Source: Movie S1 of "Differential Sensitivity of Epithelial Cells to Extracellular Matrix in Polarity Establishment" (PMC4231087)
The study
The author compares three epithelial cell lines, MDCK II (dog renal tubule), EpH4 (mouse mammary gland) and R2/7 α-Cate (human colon cancer cells with α-catenin restored), in flat culture, in matrix gels and in suspension, and examines their apical-basal polarity and 3-D morphogenesis.

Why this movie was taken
It is the MDCK II part of a live-imaging set with one movie per cell line. Cells in medium with 10% serum were placed in a U-bottom well of a Lipidure-coated 96-well plate, whose walls do not allow cell attachment, and left 1–2 h so that most settled at the bottom. About 20–30 cells per well are described for this experiment. No drug treatment or matrix gel is mentioned for it. Single panel, transmitted light with a 10× phase-contrast lens, no fluorescent marker. One frame every 30 min for 24 h; the clock gives hours:minutes from the start of imaging, and the last frame reads 1 day. Scale bar 101 µm. The curved well bottom is not optically ideal.

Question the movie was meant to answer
How do MDCK II cells in a non-adherent well behave and arrange themselves over 24 h?

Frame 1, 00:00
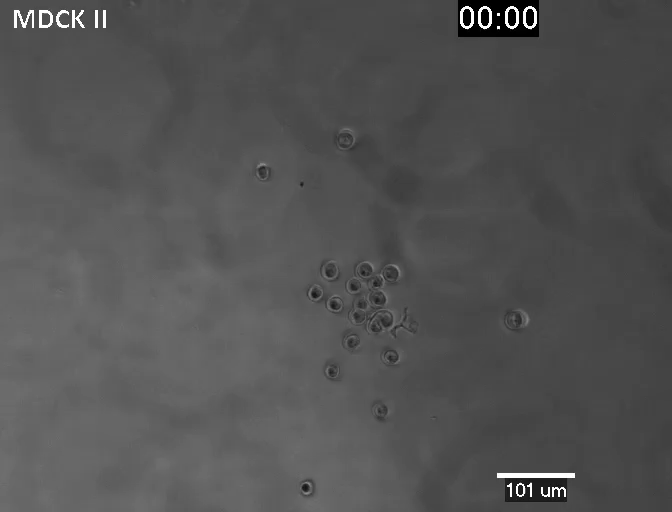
These MDCK II cells are kidney tubule epithelial cells that have been stripped of both of their usual spatial cues, matrix and neighbours. In a normal sheet, integrins bound to matrix mark the basal side, while E-cadherin, linked through α-catenin to actin, holds the lateral sides together and tight junctions border a free apical surface. Here the coated wall offers nothing to grip, so integrin-based spreading and crawling should be unavailable. Any assembly must come from gravity gathering cells in the curved bottom, chance contact, and cadherin adhesion followed by actomyosin tightening. The experiment asks how far that carries them: whether they aggregate, compact and perhaps organise a polarised cyst. Matrix that the cells secrete themselves could later supply a basal cue.

At the start they are still mostly individuals. About twenty cells, each roughly 20 µm across, are round and without lamellipodia, as expected when cortical tension is unopposed by adhesion. Most have collected in a loose group with gaps between them, and a few lie 100 µm or more away. Some touch, but their outlines stay circular, so these contacts have not yet broadened into mature junctions. One pair near the group's edge looks more closely joined, with one cell curved around the other; it may be an early adhesion, a doublet that survived dissociation, or one cell engulfing another. Phase contrast cannot show polarity at this stage.

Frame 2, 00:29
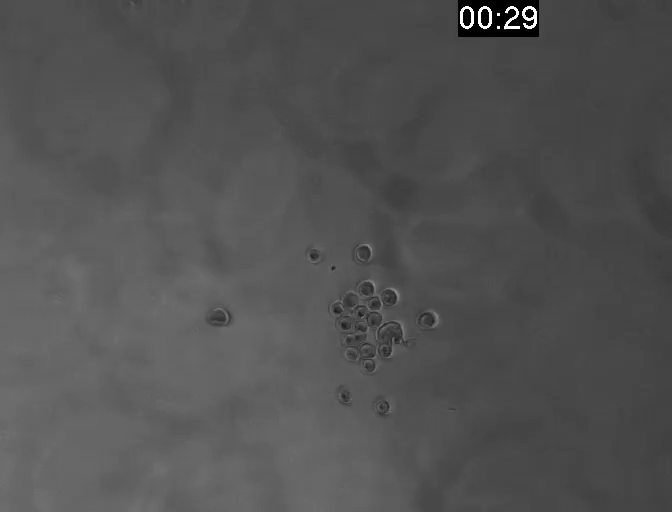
The MDCK II cells are being gathered mainly by gravity. Outlying cells on several sides have closed in by roughly 110–150 µm in half an hour, assuming I have matched them correctly, and another has come into view on one side. That is about 4–5 µm/min, faster than MDCK cells usually crawl, and they remain round without lamellipodia. A small particle, presumably debris, has moved inward a similar distance, which also points to passive rolling or sliding down the curved, non-adhesive wall.

In the central group, gaps have shrunk and several contacts now look straighter, with neighbours slightly flattened against each other. Cadherin engagement probably begins to hold them here, though crowding alone could do this. Most outlines are still distinct, so the group has not compacted.

The tightly joined pair now appears as a large notched body with a small round cell beside it. This cell could be the former partner or a new arrival, so engulfment remains unproven.

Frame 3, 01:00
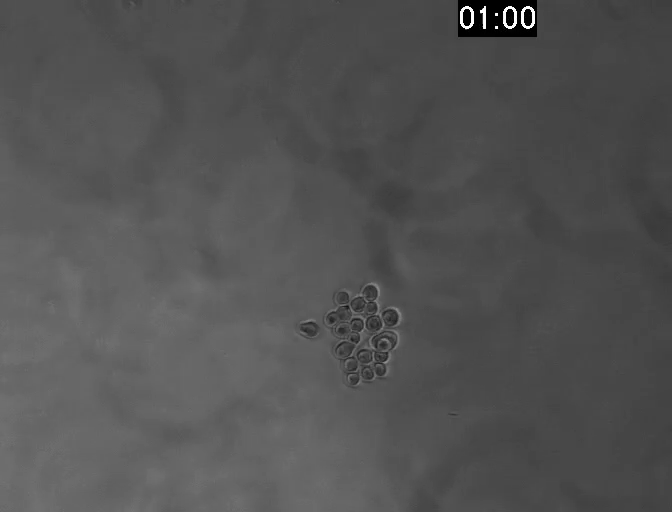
The MDCK II cells have nearly finished collecting, and cell-cell contact is becoming the main influence on them. The outliers above, below and to one side have apparently joined the group's margin. Only one remains apart, having come about 100 µm closer at 3-4 µm/min, still consistent with sliding down the wall. It is tapered on the side away from the group, so not every arriving cell is round; drag, a bleb or some active shape change could explain this.

Within the group, several contacts are flattened, probably as cadherins engage and cortical tension falls locally. Yet individual outlines, a scalloped margin and open gaps persist, so actomyosin has not visibly compacted the cells.

The large notched body now appears as an oval surrounding a smaller round profile. This strengthens the cell-in-cell possibility: in other detached epithelial cells, cadherin adhesion and Rho-ROCK contractility drive entosis. One cell lying over another, or a large vacuole, could look the same.

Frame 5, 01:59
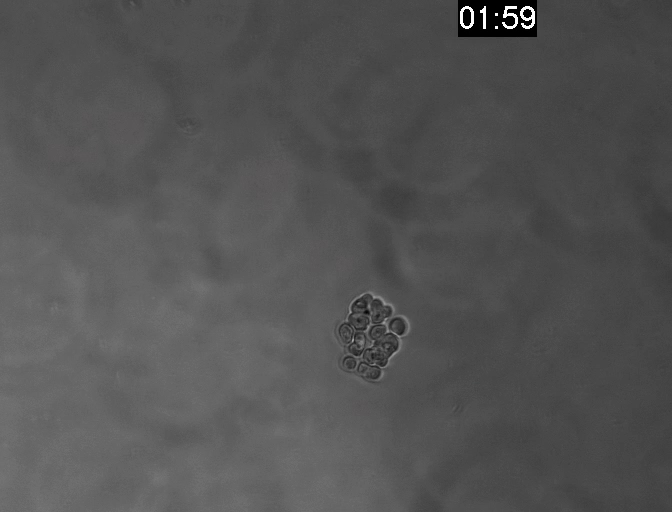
The MDCK II cells have moved from simple contact to adhesion, coalescing locally before tightening as a whole. The last outlier has joined the margin, and many formerly round cells now share broad, flattened borders in doublets and small clumps with smoother common outlines. Cadherin clusters linked to actin by α-catenin probably lower tension along these contacts, while actomyosin on the free surfaces pulls neighbours together. The group has shortened only about 10-15%, and clefts still separate the clumps, so compaction is patchy; some apparent merging may be cells stacked in depth.

Adhesion is uneven: one cell on the flank remains a smooth sphere. Another at the lower end, probably the one touching the group an hour ago, was briefly left behind as its neighbours drew in, suggesting early contacts can break.

The large oval body is now part of a lobed clump and its enclosed profile is no longer distinct, which weakens the cell-in-cell reading and favours overlap, without excluding entosis. No lumen is recognisable.

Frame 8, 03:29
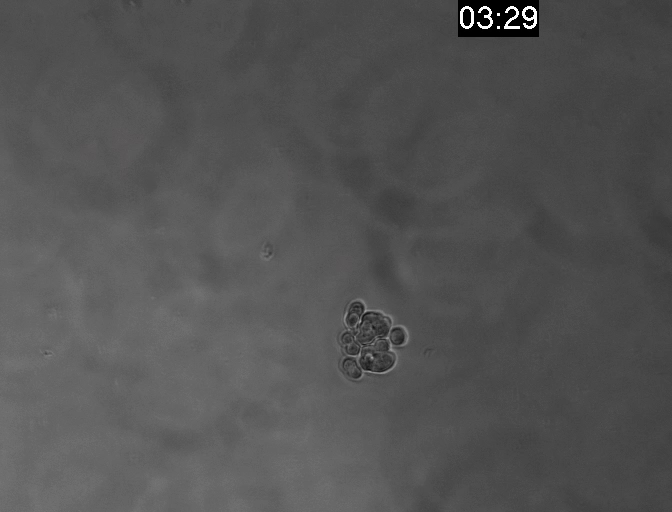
The MDCK II cells are now compacting within sub-aggregates faster than they pull the whole group together. Two multicellular masses have replaced much of the earlier cobbled group: the upper is about 40 µm across, the lower a flatter oval of roughly 45 by 30 µm. The lower one smoothed first, then the upper. Their free margins have lost most of their scallops and internal borders are hard to follow, as expected if cadherin contacts spread while cortical actomyosin tightens the outer surface. Overlap in depth also hides borders, so true cell fusion need not be involved.

The whole group has shortened by only about a tenth, and clefts still divide the masses. Small pairs along one flank have shifted and turned, so contacts between clumps probably remain weak enough to permit rearrangement. One pair-like body there has become a smoother oval. The single cell on the opposite flank is still spherical: touching neighbours has not been enough to make it flatten against them.

A bright spot in the lower mass could be a cleft, vacuole or dying cell; it is not evidence of a lumen.

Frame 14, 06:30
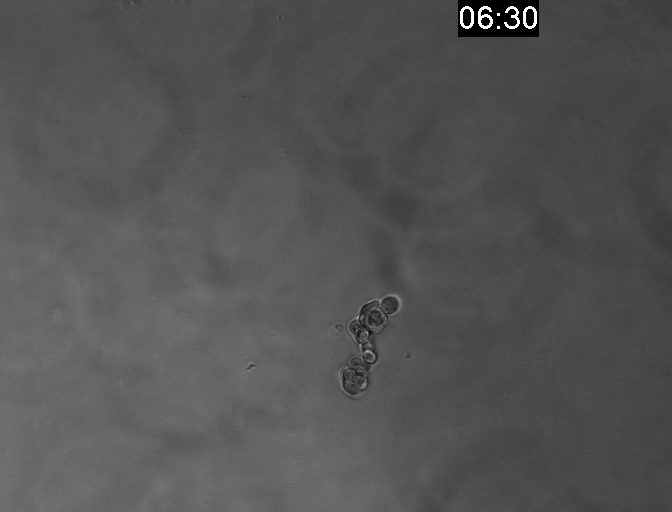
The MDCK II cells are rearranging rather than tightening into one ball: strong contacts survive within clumps while weak ones between clumps peel apart. The two main masses still touched at 04:30 but had parted by 05:00, when the lower one had swung away. A short string of cells on the flank kept its hold on the upper mass. Its free end stood about 10 µm clear of the lower mass at 04:30, then met it by 05:00, so the bridge is a contact made, or remade, as the direct one failed. The aggregate is now narrower but more than a third longer. This supports the earlier view that contacts between clumps were weak. Probably each clump's contractile cortex rounds it up and peels poorly reinforced cadherin junctions, while firmer ones act as hinges; convection could add to the turning.

Both masses now look smaller in outline, through compaction, stacking in depth or both. The spherical cell has travelled round with the upper mass, so it is attached despite barely flattening. One small, bright-rimmed cell in the bridge may be rounding, dying or out of focus. The rounded profile inside the upper mass could be an overlapping or enclosed cell, and does not establish a lumen.

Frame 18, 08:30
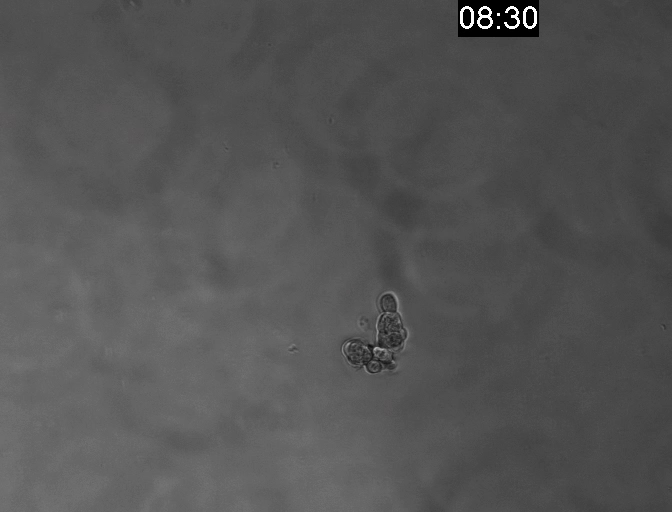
The MDCK II aggregate has folded back on itself, bringing the two masses closer without merging them. The lower mass swung up beside the bridge within the first half hour, and the string became a bent, L-shaped cluster about a quarter shorter from end to end. The bridging cells therefore act as a hinge: their cadherin junctions hold but do not fix the angle. Such a quick swing probably owes as much to gravity or convection as to contraction. More small cells appeared in the bridge as it turned, so some had been hidden by stacking.

Slower remodelling followed. Cells in the crook crowded together until about 08:00, then a notch reopened there, while the upper mass became a straighter-sided column. The formerly spherical cell now meets that mass across a broad, flat base, so its adhesion has probably matured after hours of weak contact, though the new viewing angle may exaggerate this. The small, bright bridge cells could be rounded, stressed or dying; no lumen is recognisable.

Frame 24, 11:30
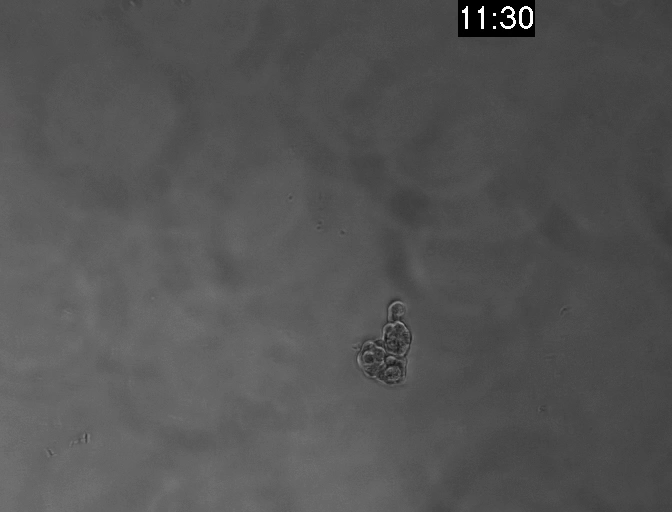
The MDCK II cells are turning the flexible bridge into a third compact mass, closing up the bent aggregate. Until about 09:30 the bridge was still a knot of small, separate-looking cells. Between 10:00 and 10:30 most joined a more continuous, rounder lobe, probably as their cadherin contacts broadened and actomyosin tightened the shared outer surface; it is not yet smooth. The bright cells no longer stand out and no cell is visibly shed, which weakens the idea that they were dying, although they may have been covered or lost from focus.

The two older masses came edge to edge by about 10:00 and eased apart slightly, leaving a dark pocket between the three lobes at 10:30-11:00. By 11:30 they lay flush along a broader face. The cluster is about 15-20% narrower but hardly shorter, and clefts persist, so the lobes have packed together without becoming one sphere.

The formerly spherical cell stays perched on the upper mass. It stretched by 09:30 and now has a rounded tip on a pale stalk, so it holds firmly without being drawn in. Rounded profiles inside the side mass could be overlapping cells or vacuoles; no lumen is established.

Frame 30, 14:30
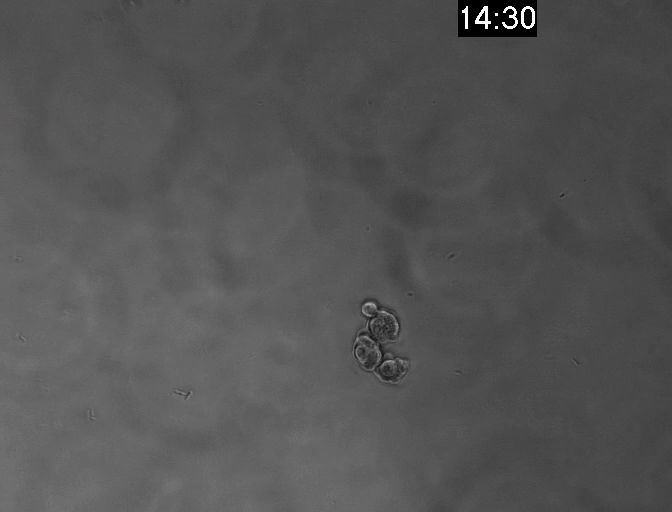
The MDCK II aggregate is swapping which of its contacts carry the load, opening from a packed triangle into a C-shaped chain. The three masses stayed huddled until about 13:30, then within an hour the former bridge lobe peeled away from the upper mass, leaving a wide gap. If I have tracked them correctly, the contact between the two older masses, begun around 10:00 and flush only by 11:30, is the one that held, while the older bridge link failed. Junction strength therefore does not simply follow age; cadherin contact area and the tension across it probably matter more, and convection may have helped. A small dark cell wedged in the outer crook between the two older masses stayed with the side mass and may add to that contact.

The upper and side masses have become smoother ovals, consistent with continued cortical tightening within each lobe, whereas the bridge lobe is still knobbly.

The perched cell shortened from about 13:00 and is now a bright sphere on a narrow contact, reversing its earlier broad attachment. Retraction, mitotic rounding or early death could each explain this; no division is visible. Round profiles within the lobes still do not establish a lumen.

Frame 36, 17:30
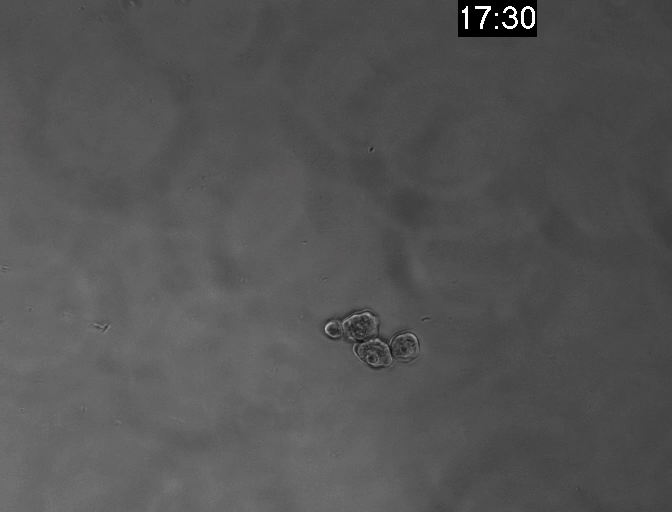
The MDCK II aggregate now behaves as one linked unit instead of re-sorting its contacts. The three-mass chain and its perched cell turned together through roughly 40° by 15:30 and about 55° by 16:30, while the angle between the masses stayed near 95-105°. The links therefore carried the turn without visibly bending, either because the cadherin junctions are firmer or because nothing strained them; the turn itself may be passive. Deep clefts persist, so compaction is still local.

The former bridge lobe lost its knobs by about 16:00 and is now a smooth, rounded mass, the last of the three to compact. The upper mass turned lumpy at 15:00, smoothed within half an hour, and was knobbly again around 16:30-17:00, so its cells still shift within it.

The perched cell stayed attached, drew to a point around 17:00 and rounded again. Hours without visible division or breakup weaken mitotic rounding and early death as explanations.

The middle mass shows a ringed profile near 10 µm since 16:30, perhaps a vacuole, an enclosed cell or a small cavity. In other suspension cultures, MDCK cells form cysts with the apical marker Gp135 facing outward (PMC13553070), so even a cavity would not prove an apical lumen.

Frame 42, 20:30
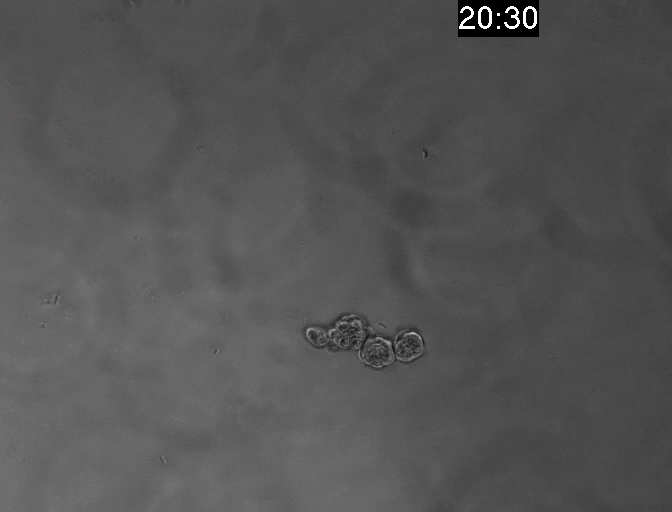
The MDCK II aggregate is straightening at its joints without breaking them. The angle between the three masses opened from about 100° to roughly 135°, nearly all of it by 18:30, and the whole chain with its perched cell is now about a quarter longer. The cadherin contacts hold but still work as hinges. Narrow necks probably let each contractile lobe stay rounded while convection or gravity swings the chain, and the lobes still do not merge.

The upper mass was smooth at 18:30-19:00, then grew lumpy from 19:30 and now shows many small rounded bulges. Its cells may be loosening as cortical tension or adhesion changes locally; blebbing, early death or turning to expose another face are alternatives. It has smoothed after such episodes before.

The middle mass has become rounder and lost its distinct ringed profile by 19:30, which weakens the case for a stable cavity, though rotation or focus could hide one. The perched cell alternated between round and oval but stayed attached, with no visible division.

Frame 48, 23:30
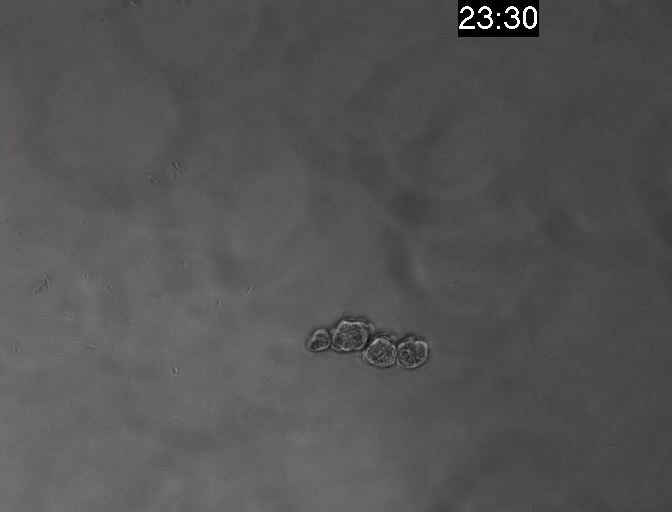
The MDCK II aggregate is holding a chain-like form: each lobe keeps its cells together, but the lobes still do not pull into one sphere. The joint at the middle mass opened further, from about 135° to 155°, mostly between 21:00 and 23:00, while chain length hardly changed. The cadherin contacts therefore remain hinges, although convection or gravity may supply the movement.

The upper mass had largely smoothed by 21:30, with brief small bulges around 23:00, but a pale bulge persists at its shoulder next to the middle mass and a small lobe comes and goes beside the perched body. The middle mass grew knobbly at 21:00-22:00, then smoothed by 22:30. This partial reversal, with no visible shedding, weakens the early-death reading of the upper mass's lumpiness; probably surface cells round up and are drawn back by cortical tension, though lobe rotation could contribute.

The perched body stretched at 21:30, rounded, tapered and now looks faintly two-lobed. It could contain two cells, but no division was caught. Dark lines inside the middle and end masses may be cell borders or clefts; no lumen is established.

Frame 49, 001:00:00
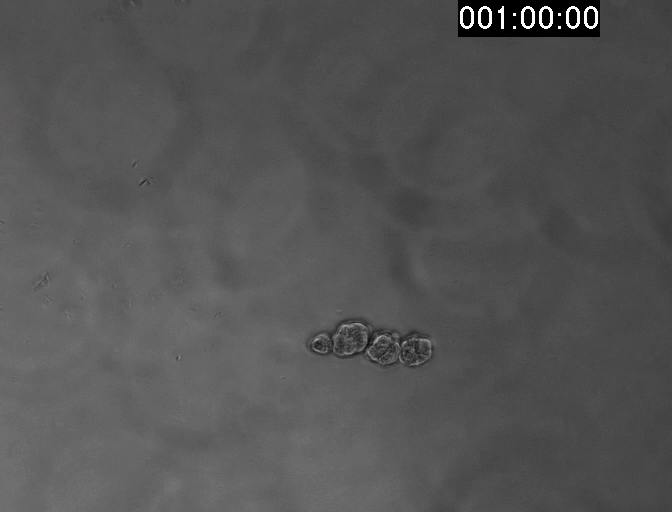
The MDCK II aggregate ends the day as a linked chain of compact lobes, neither scattered nor rounded into one sphere. Over the last half hour its length barely changed and the middle joint opened only slightly, to roughly 160°, so the narrow contacts still hold and still bend. Cadherin adhesion and cortical tension were probably enough to compact cells locally, but the small contact areas between lobes seem unable to pull the lobes together.

The perched body has lost its faint two-lobed outline and now shows a rounded, ringed profile under a thin, tapered cap. This weakens the two-cell reading; overlap, a vacuole or rotation could explain it. A shallow cleft again sets off a small bulge of the upper mass beside the perched body, much as at 22:30, so its surface cells still shift or the lobe has turned.

No lumen is recognisable at 24 h. Phase contrast cannot tell whether these cells have polarised, so that needs apical and basal markers.

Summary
MDCK II cells in this well assemble with no wall to grip. Gravity supplies the meeting, cadherin adhesion probably the hold, and actomyosin tension the local rounding. About twenty separate, round cells slid down the curved bottom and had joined one loose group by 01:59, with flattened contacts. They then compacted piecemeal: two smooth masses appeared by 03:29, and their direct contact let go by 05:00, just as a string of flank cells met the lower mass and bridged them. The aggregate lengthened by more than a third, folded back by 07:00, and the bridge itself became a third lobe, smooth by about 16:00. The lobes huddled at 11:30-13:30, then opened into a bent chain by 14:30, as the old bridge link to the upper mass parted and a newer contact held. From then on the links persisted but bent, the middle joint widening from about 100° at 17:30 to 160° at 24 h. The aggregate ended as three compact lobes plus a smaller end body. No scattering, visible division or recognisable lumen was seen.

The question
These MDCK II cells gather, adhere and compact into small lobes, but the lobes do not merge into one sphere within 24 h. The movie answers the behavioural question clearly for this well: compare separate cells at 00:00, joined cells at 01:59, the hinged cluster at 08:30, smooth lobes at 17:30 and the linked chain at 24 h, nearly three times as long as wide. In the study's companion movies, EpH4 and R2/7 α-Cate cells in the same kind of well each end as one nearly round spheroid, so the well does not by itself prevent merging. It answers the internal arrangement only partly, because overlap and the curved well hide cell borders, cell number and depth. It does not show apical-basal polarity, and the absence of a recognisable lumen does not exclude a small one. One well cannot establish how typical the chain is, and the molecular causes are inferred.

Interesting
1. The lobes touch for hours yet never coalesce. Their outer surfaces may have become apical and poor in cadherin: in other matrix-free cultures MDCK cells form cysts with apical Gp135 outward (PMC13553070), and mature ovarian cancer spheroids with outward apical markers and a matrix coat stop coalescing while young ones still merge (PMC8358442). Stiff cortices could also arrest merging. The arrest is clear, the cause a guess. Stain podocalyxin, E-cadherin, ZO-1 and laminin, and inhibit ROCK with Y-27632.

2. Contact age did not predict survival: a link between the older masses, begun around 10:00 and flush by 11:30, apparently lasted, while the earlier bridge link failed by 14:30. Contact area or load may decide. Confidence is moderate, because lobes were tracked at 30 min intervals. Image E-cadherin-GFP and F-actin in 3-D every few minutes, and damp convection.

3. Lobes turn lumpy and largely smooth again, notably the upper mass at 15:00, 16:30 and 19:30-21:30, without visible shedding. Surface cells may round up and be drawn back, although rotation could look similar. Confidence is low to moderate. Label membranes and nuclei mosaically, with a caspase reporter, in light-sheet imaging; nuclear counts would also reveal hidden divisions, which MDCK cells can undergo in low-attachment wells (PMC13553070).

